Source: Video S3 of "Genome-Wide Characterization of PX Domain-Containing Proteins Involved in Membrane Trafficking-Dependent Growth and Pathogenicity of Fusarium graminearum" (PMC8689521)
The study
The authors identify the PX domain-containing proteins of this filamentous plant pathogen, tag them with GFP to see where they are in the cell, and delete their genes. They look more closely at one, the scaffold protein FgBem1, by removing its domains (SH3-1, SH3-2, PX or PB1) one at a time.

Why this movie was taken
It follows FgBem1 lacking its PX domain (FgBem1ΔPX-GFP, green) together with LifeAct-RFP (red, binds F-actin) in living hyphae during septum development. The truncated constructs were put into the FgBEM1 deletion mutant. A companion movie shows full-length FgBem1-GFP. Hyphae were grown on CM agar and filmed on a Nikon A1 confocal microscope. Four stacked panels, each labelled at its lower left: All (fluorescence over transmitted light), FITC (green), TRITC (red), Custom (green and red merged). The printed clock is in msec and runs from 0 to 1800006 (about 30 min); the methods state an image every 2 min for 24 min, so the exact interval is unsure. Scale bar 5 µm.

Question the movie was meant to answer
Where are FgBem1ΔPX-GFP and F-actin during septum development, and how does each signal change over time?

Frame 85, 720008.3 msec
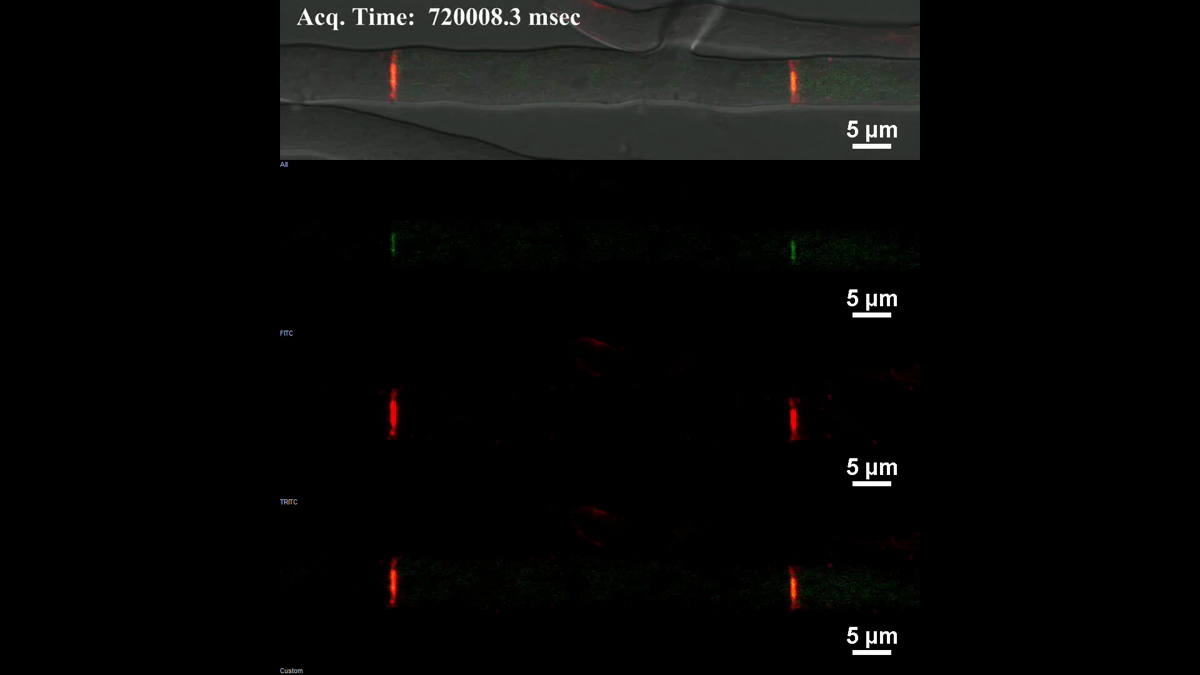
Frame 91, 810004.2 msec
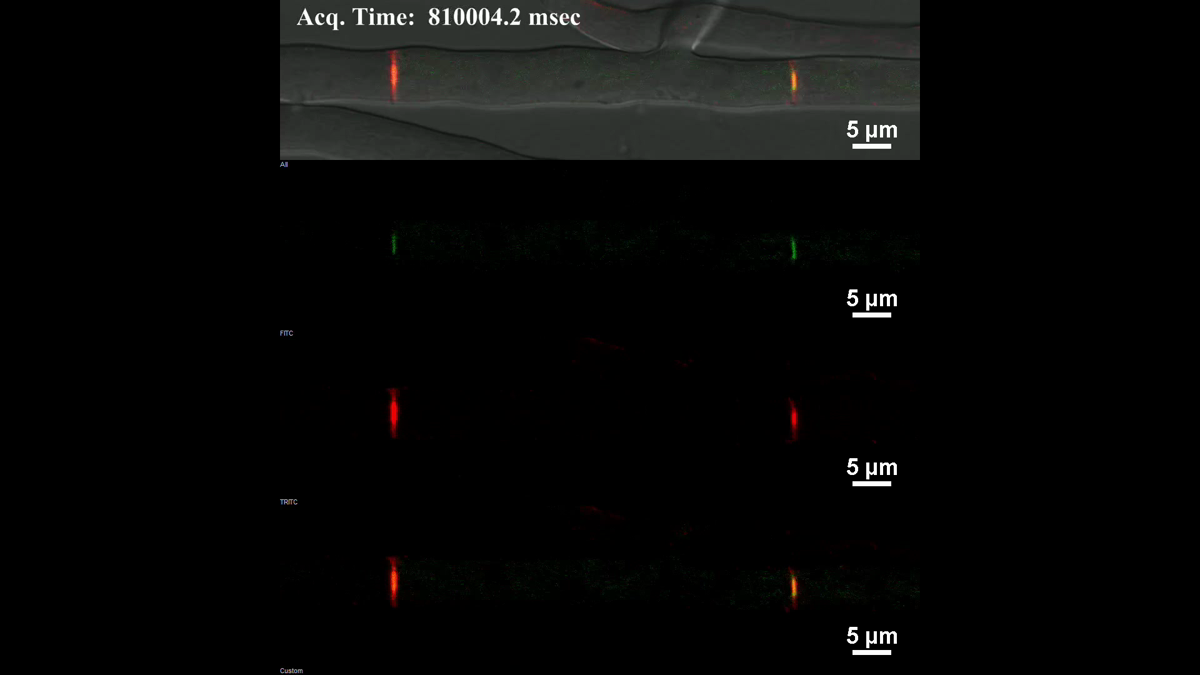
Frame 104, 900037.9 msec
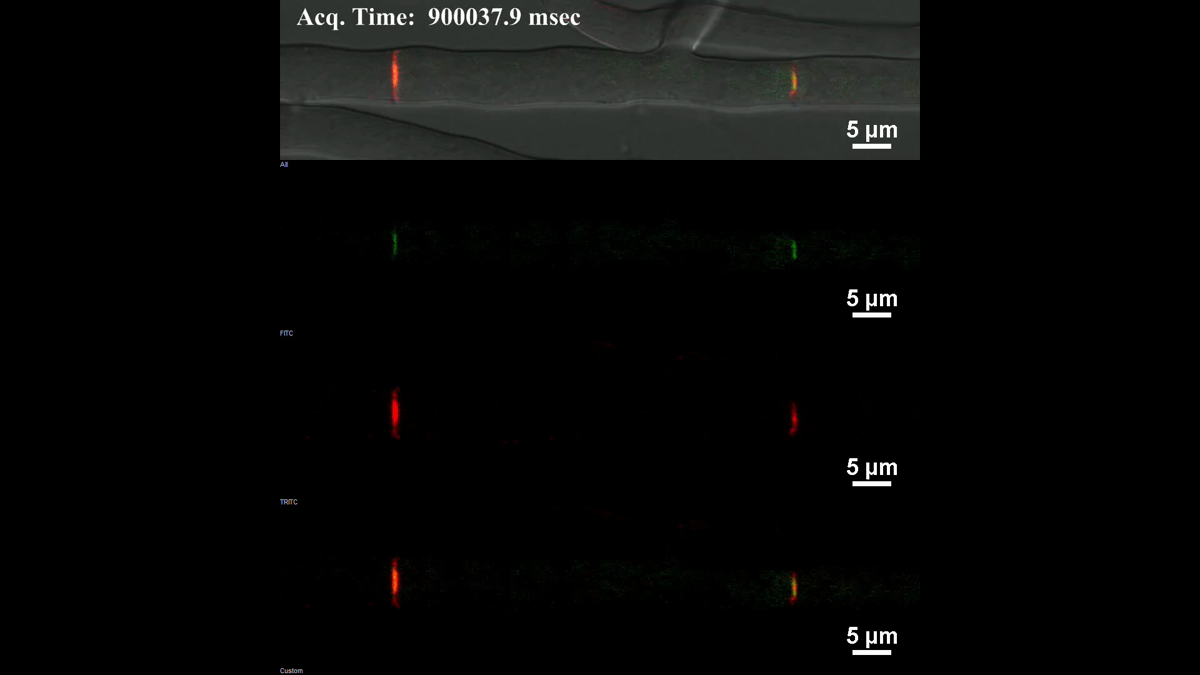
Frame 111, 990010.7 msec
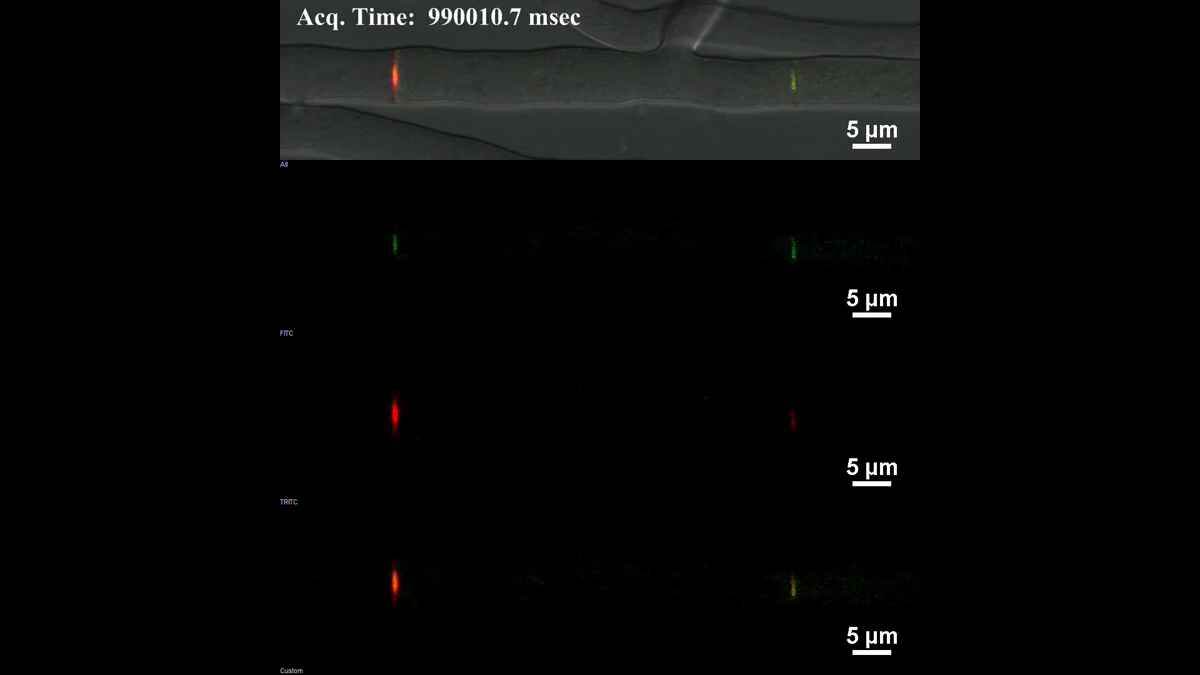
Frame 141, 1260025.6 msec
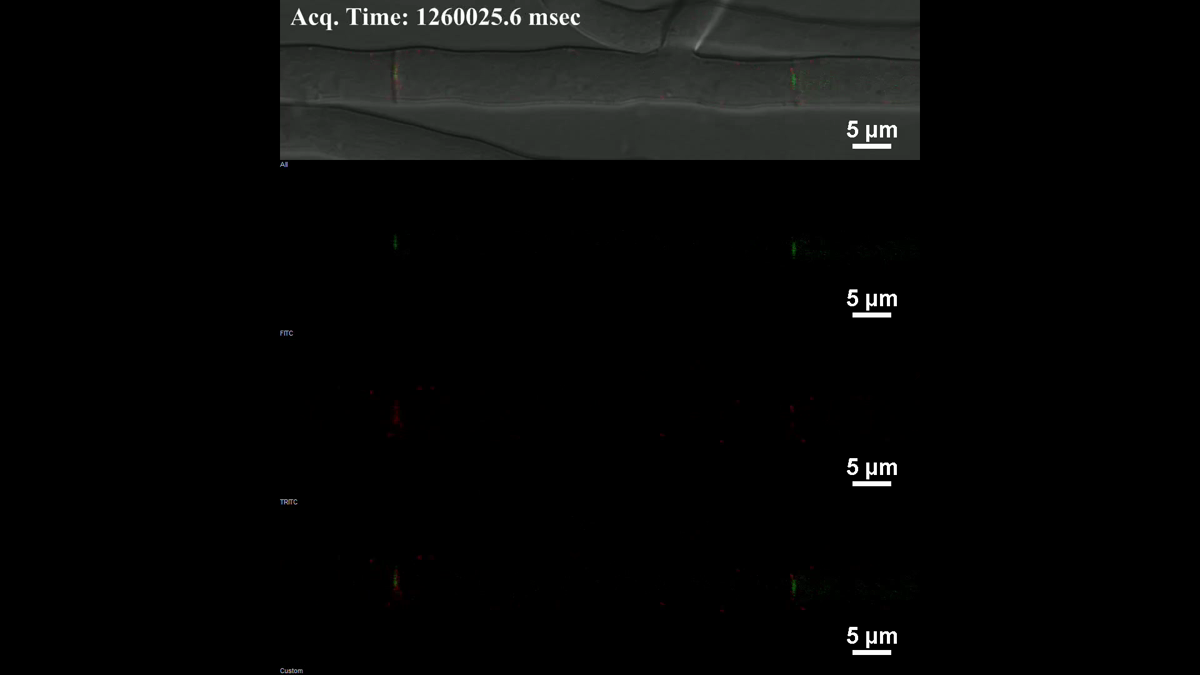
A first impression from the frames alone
FgBem1ΔPX stays on the central septum after the contractile F-actin is nearly gone. Seen: at the right septum LifeAct weakens from 810 s and is faint by 990 s, while a GFP line about 3 µm long persists. The left septum repeats this after its later closure, so GFP exceeds the residual actin at both by 1260 s. The left ring was bright at 0 s with no GFP, which also argues against bleed-through. Known: PX domains often bind phosphoinositides, and Bem1 scaffolds also bind PAK and Cdc24. Inference: other domains hold the scaffold on the newest septal membrane or around an unresolved pore, so it may act in late wall synthesis or pore maturation rather than only in ring contraction.

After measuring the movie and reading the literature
Truncated scaffold outlasts actin ring at new septa
At both of two new cross-walls in one Fusarium hypha, a scaffold protein lacking its lipid-binding PX domain stayed at the centre for a few minutes after the actin ring had nearly gone; it then faded too, and this movie cannot tell whether that late fading is release of the protein or loss of fluorescence.

What could not be tested comes first: there are no raw data, no bleaching, untagged or LifeAct-only control, and no second movie of this strain. Everything below rests on two septa in one hypha.

FgBem1 is a polarity scaffold that gathers at the centre of new Fusarium septa. The first reader saw that a version without its lipid-binding PX domain stays there after the contractile actin has nearly gone. That is real at 2 of 2 septa. At the right septum LifeAct falls from 453 at 810 s to 99 at 990 s while green goes only from 180 to 140; the left does the same later. It is not bleed-through: the left ring was bright at 0-90 s with almost no green. One full-length septum behaves likewise.

So, in this hypha, PX was not required to bring FgBem1 to the septum or to hold it for several minutes beyond most of the actin. Which domains hold it, and whether it helps wall synthesis or pore maturation, is untested. The result fits yeast, where a fragment without PX suffices for localization, and Neurospora, where the source paper cites PX as dispensable.

The paper stresses the other half: ΔPX-GFP disappears from mature septa, so PX stabilises it. It is indeed nearly gone by 1440 s. But the left septum runs about 200 s behind the right in actin loss, and 163-318 s in GFP arrival, while GFP half-loss is only 51-88 s apart and the tail -15 to +36 s. A shared logistic decay prefers a 30 s lag. Cytosolic GFP fades in every compartment, unlike in the full-length movie. This suggests that part of the late loss follows the clock, for instance by bleaching.

Several measurements weaken that. The half-loss lag is below one 90 s sampling step; the 75% level gives 12-520 s; an exponential decay with a display floor cannot tell the lags apart; the two septa have their largest drops in neighbouring, not identical, intervals. A still image of mature ΔPX septa without GFP (Fig. 8D) and the long persistence of full-length protein support real instability. I put clock-linked loss at about even odds.

Published status: Fig. 8E already displays a ΔPX line outlasting actin at 18-24 min, though the text does not say so. The finding as handed in is therefore in the source paper as a picture. What is left is the two-septum timing comparison, which is not shown there. Raw data with a bleaching control and sparse imaging of many ΔPX septa aligned to closure would settle it.

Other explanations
(1) Authors' reading: without PX the septal pool is intrinsically unstable and leaves after maturation (about 45% as main cause of late loss). For: Fig. 8D still; full-length persists at 53% of peak at 1440 s; the exponential fit permits it. Against: loss does not visibly follow septum age in threshold times and the logistic fit, and the cytosol fades too. Both may act, e.g. a septal pool exchanging with a bleached cytosol.
(2) LifeAct bleed-through (<3%): left ring bright at 0-90 s with almost no green; late green with red near zero at right.
(3) Wall autofluorescence (about 5%): signal starts as paired inward-moving spots and fades while the wall stays visible in transmitted light. No untagged control, so not formally excluded.
(4) LifeAct bleaches or clips first, so GFP only seems to outlast actin (about 10%). Against: red loss follows septum age with a roughly 200 s lag. For: few red pixels remain anywhere late (2-19 above 30 after 1350 s), so late red sensitivity is not well shown.
(5) Focus drift: no sudden defocus (oblique-wall contrast steady at about 11-12), but lower-hypha contrast declines slowly from 9.8 to 7.3, so slow drift may add to late fading (about 10%).
(6) Role in late wall synthesis or pore maturation, or holding around an open pore: untested here.

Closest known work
Nearest opened paper: PMC8689521 (source). Same: full-length FgBem1 stays after actin in text and Fig. 5, and Fig. 8E displays it for ΔPX. It also cites a Neurospora study (ref. 38, not available in search a check, known only through this paper) with BEM-1 as a ring round the pore after septation and PX dispensable for localization. Left as new: only the two-septum comparison suggesting GFP loss does not follow septum age.
PMC7409549 (opened): in budding yeast a fragment with the second SH3 domain and Cdc42-binding element, without PX, reproduces Bem1 localization; Boi1/2 anchor it at the bud neck. Same: division-site targeting without PX. Differs: yeast; no comparison after actin loss in the passages read.
PMC4011870 (not opened, abstract): actomyosin stages of Neurospora septation. PMC9713459 (not opened, abstract): Boi1/2 at the yeast neck, unaffected by actin perturbation.
Eight searches found no closer report; openly licensed papers only.

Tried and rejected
Bleed-through (rejected: ring pixels at 0-90 s). Sudden defocus (rejected; slow drift not excluded; the overall DIC sharpness number in a check was contaminated by fluorescence noise and not used). ROI choice: 9 windows, only the 75% level unstable. Whole-curve lag for green had poor residuals, so threshold times and a decay-only fit were used. Exponential-plus-floor fit: uninformative about lag and no better than the logistic at 195 s (5269 vs 5392; logistic best 2371), jackknife lags scattered 0-225 s, so counted as no support. Bleaching rates were not taken literally because 94-100% of cytosolic pixels are clipped to zero from 1350 s.

